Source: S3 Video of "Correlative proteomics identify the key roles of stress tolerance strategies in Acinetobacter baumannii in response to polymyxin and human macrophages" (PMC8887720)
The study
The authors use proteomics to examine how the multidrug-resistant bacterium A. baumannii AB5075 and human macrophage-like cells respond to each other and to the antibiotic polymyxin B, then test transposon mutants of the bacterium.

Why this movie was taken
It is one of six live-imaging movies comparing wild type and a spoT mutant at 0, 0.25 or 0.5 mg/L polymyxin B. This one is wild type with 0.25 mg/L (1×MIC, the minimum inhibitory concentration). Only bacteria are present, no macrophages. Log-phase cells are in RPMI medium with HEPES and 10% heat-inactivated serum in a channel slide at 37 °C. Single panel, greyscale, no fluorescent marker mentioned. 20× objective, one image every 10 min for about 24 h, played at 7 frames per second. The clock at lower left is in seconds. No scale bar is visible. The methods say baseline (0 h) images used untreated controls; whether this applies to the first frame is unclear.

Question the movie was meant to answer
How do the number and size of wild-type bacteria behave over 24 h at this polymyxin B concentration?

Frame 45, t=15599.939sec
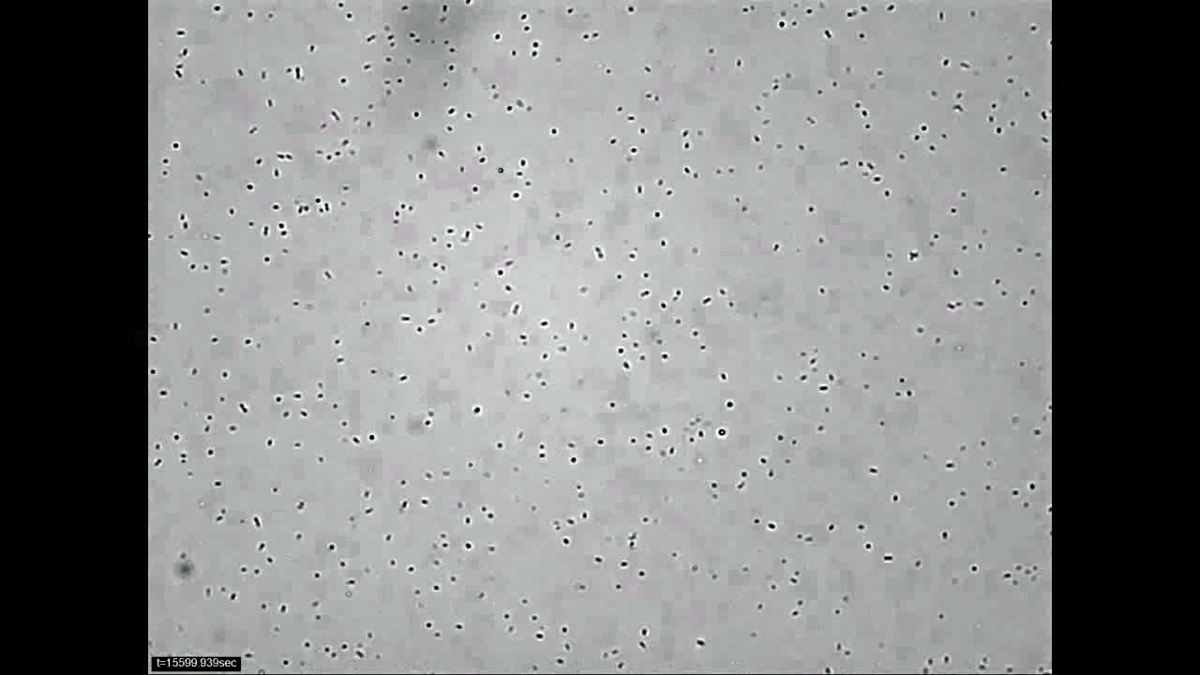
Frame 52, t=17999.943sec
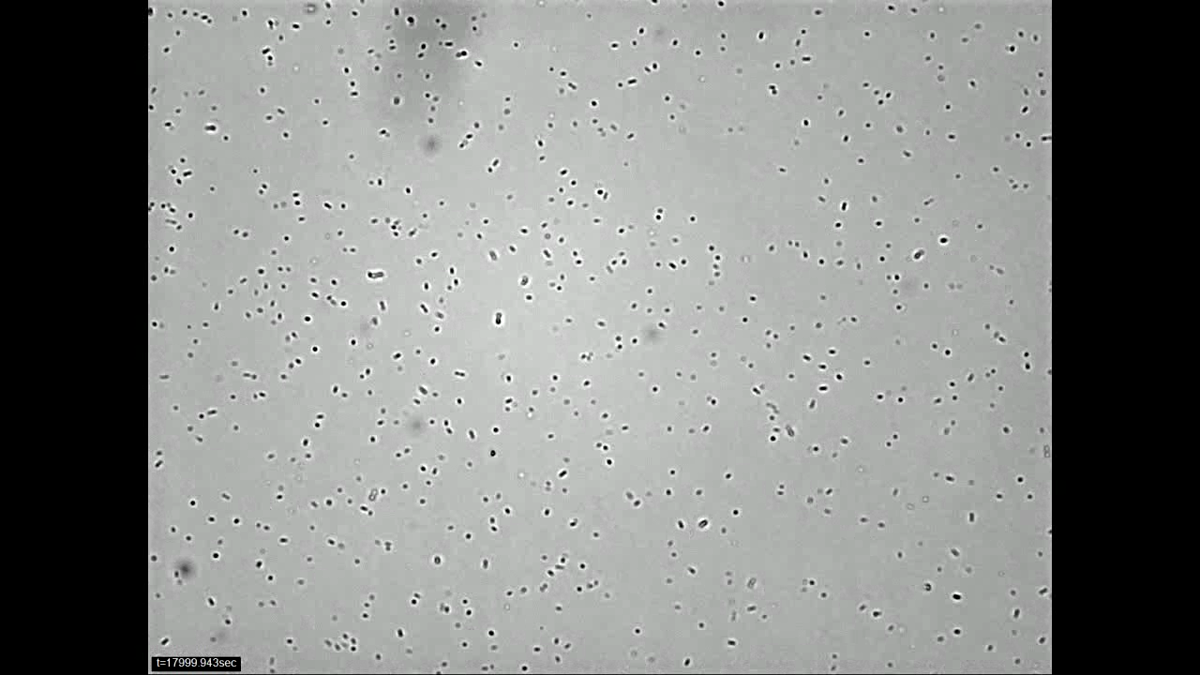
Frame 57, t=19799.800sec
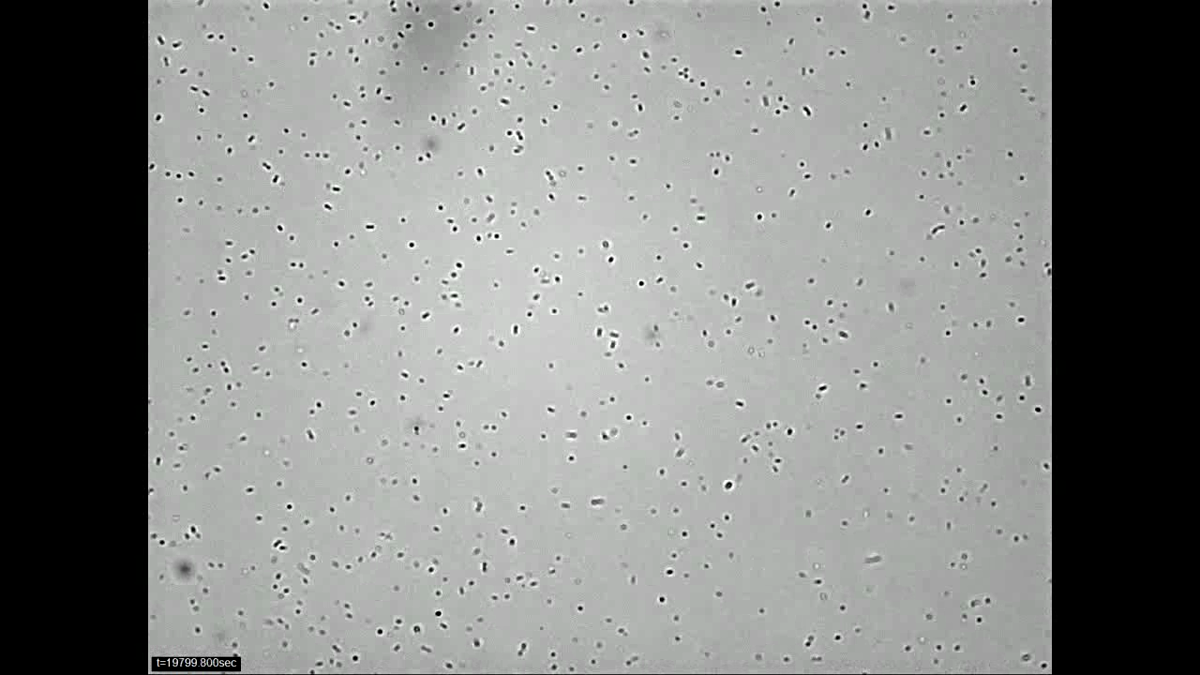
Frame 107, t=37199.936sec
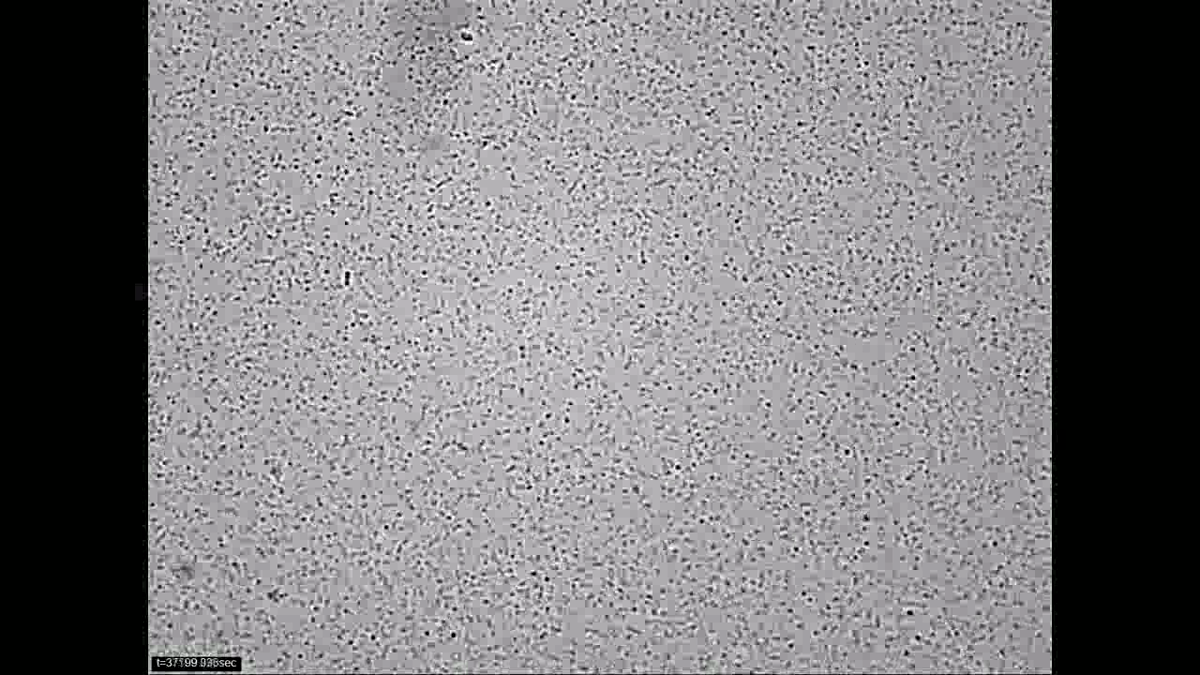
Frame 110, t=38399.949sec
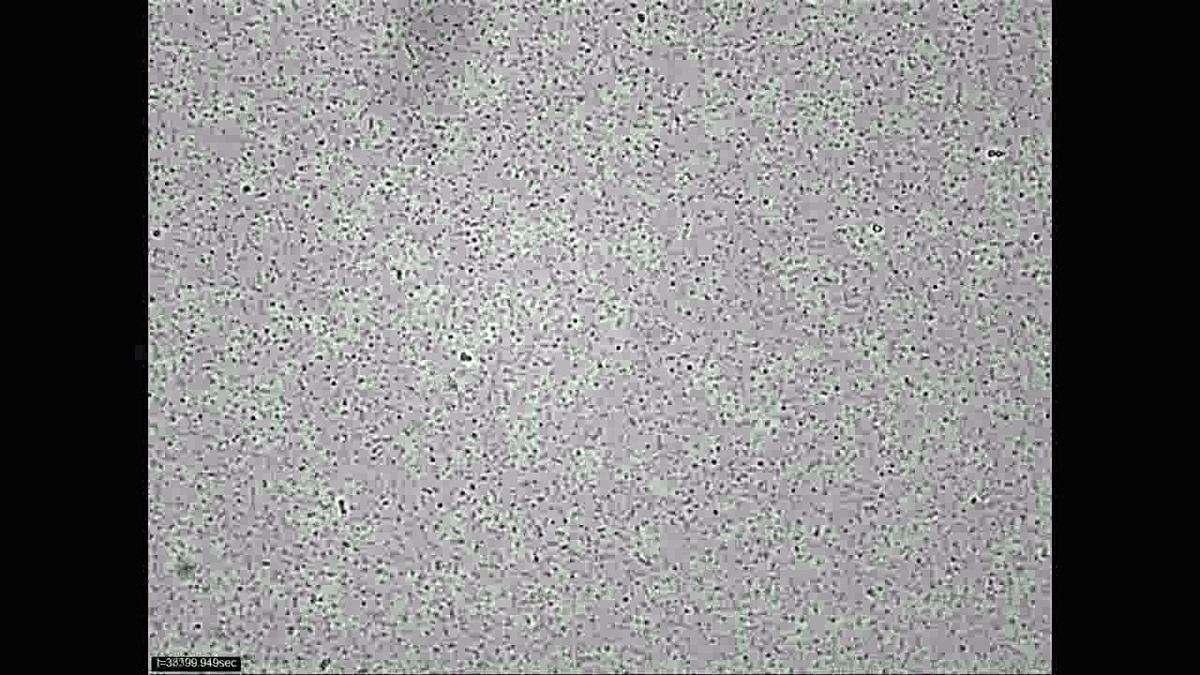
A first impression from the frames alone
Cells in chains appear hours before the crowd, then fade from view and reappear at the front's rim. Seen: linked rows and long segmented rods are absent early, appear from about 20,400 s, are conspicuous in frames 64 to 78, and are few by frame 86. The front in frame 93 carries many elongated cells at its rim. Inference: the first cells to resume growth under polymyxin B may elongate and divide without separating, for example because envelope remodelling or lipooligosaccharide loss disturbs daughter separation. The chains would then be an early visible sign of escape. Their uneven position and later disappearance also hint that they drift past from a growth source outside the field.

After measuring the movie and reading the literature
Chained bacteria appear before regrowth under polymyxin B
About 6 to 8 hours into treatment with a just-inhibitory dose of polymyxin B, a few Acinetobacter cells (at most 13 of 608 objects in one image) appear as short end-to-end chains, become fewer, and are then followed by a dense crowd whose leading part is richer in long cells than the area behind it.

What cannot be shown comes first. No chain was watched forming, because the field rearranges completely within each 10-min step. There is no drug-free control at the same growth age, and no cell was recovered for genetic or envelope tests. Cause is therefore untested.

What is seen is modest but real. Wild-type A. baumannii at 0.25 mg/L polymyxin B stays sparse for about nine hours, then a dense population sweeps in from the top of the field. Before that, thin end-to-end chains rise from 3 of about 4985 objects (frames 47-60) to 67 of about 7960 (frames 64-85), peak at 13 of 608 in frame 76, and fall to 2 of 499 by frame 86. Image contrast is matched. Crops show curved, beaded rows of about three to six cells. A looser count exceeds random contact at frames 76-83 but not in most of frames 64-73, so the early part of the reader's interval rests on a few chains judged by shape. Of the 67, 51 lie in the upper half, though some are counted more than once.

The leading part of the crowd holds 13-15% long objects against 3-7% behind in frames 93 and 95. At equal density, untreated cells give 0.4-1.4%. Crowding still contributes, mostly in frame 95.

At 0.5 mg/L the wild type shows constricted pairs and then chains and clusters, 65 of 1276 objects at frame 67, again before a dense band enters. Two points there go against the reader: the leading edge is not chain-rich, and the chains are not biased toward the upper side at first. These cells also look thicker. Chains are rare in both untreated movies at the dense stages counted, and treated spoT cells neither regrow nor chain beyond 0-2 per image, though they clump.

The best reading is late daughter separation in wild-type cells that resume growth. A native habit of the strain remains a serious rival, since AB5075 without drug is reported with extra septa and elongated cells. Lipooligosaccharide loss fits poorly in S5, where chains are too many and too widespread for a reported frequency near 2e-8, unless one clone spread.

The source paper plots counts and gives sizes but, in the passages read and in Fig 5, does not describe chains or the moving edge. Colistin-induced filaments and chaining linked to PBP1A are in print. What is left as new is the timing before regrowth, in two of two treated wild-type movies, one field each.

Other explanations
1. Native strain trait shown in late or slow growth, not a drug effect (about 25%). For: AB5075 without drug is reported with 3 or more septa, elongated or filamentous, also in stationary phase. Against: few chains in untreated wild type at equal density here, but those images are early log phase only, so growth age is not matched.

2. LOS-deficient or pmrAB mutants (about 10%). For: LOS-deficient A. baumannii chains. Against: recovery frequency in AB5075 2.33e-8, while S5 shows tens of chains in a field that began with about 450 objects, spread over the field. Settling or spread of one clone is not excluded; that frequency was for LOS loss only and under other conditions.

3. Collision and adhesion, or chance contact (about 10%). For: the loose count is at or below the shuffle in frames 64-69 and 73; treated spoT cells form irregular clumps. Against: excess at frames 76-83; single-file form; pair counts at 7-14 px near local expectation (0.92-1.20).

4. Focus, codec or segmentation artefact (<3%). Against: contrast-matched earlier images and raw crops.

5. Why chains become fewer (break-up, drift or settling): cannot be decided.

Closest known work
Nearest: PMC8545086 (opened, passages). AB5075 and other strains show 3 or more septa and elongated or chained cells, linked to PBP1A and to recovery of LOS-deficient colistin-resistant cells. Same species, strain and shape. What is left as new: the timing, i.e. few chains while growth is suppressed by polymyxin B, more chains 1-3 h before dense regrowth, in 2 of 2 treated wild-type movies.

PMC11356899 (opened, passages): inhibitory colistin gives filamented A. baumannii among shrunken cells after 30 min by electron microscopy. Same drug class; differs in strain, early fixed time, filaments not beaded chains, no regrowth.

PMC13595966 (opened, passages): 1 h time-lapse of AB5075 with a polymyxin probe at 0.25x MIC; some propidium-positive cells divide. No chains in the passages found.

PMC9765026 (not opened, abstract): PBP1A and the divisome. PMC3707782 (not opened, abstract): polymyxin B hetero- and adaptive resistance.

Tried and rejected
- The first loose length count rose weakly (L>=18 px: 3-5 at frames 49-59, 15 at 76) because dirt, halos and codec blocks add a baseline. The stricter cut was chosen after seeing this.
- Shuffle test with the loose cut: no excess in most of frames 64-73 or at 86-88.
- Codec-degraded frame 26 gave a false excess (23:13); the strict cut gave 1.
- General clustering: none in S3 (ratio near 1).
- Drift: no global shift found, but images decorrelate in one step, so drift of single chains cannot be measured.
- Leading-edge enrichment in S5: not found. At equal density S5 is still rich in long objects throughout (19/359, 50/606).
- Jitter at the S3 front: 257:197 by frame 95, so crowding gives much of the raw count.
- S5 chains are thicker, bright-haloed, often clustered, and remain after the band passes, so they may not be the same cell state as in S3.
- S5 frame 18 (72 long objects, very low contrast) treated as artefact.

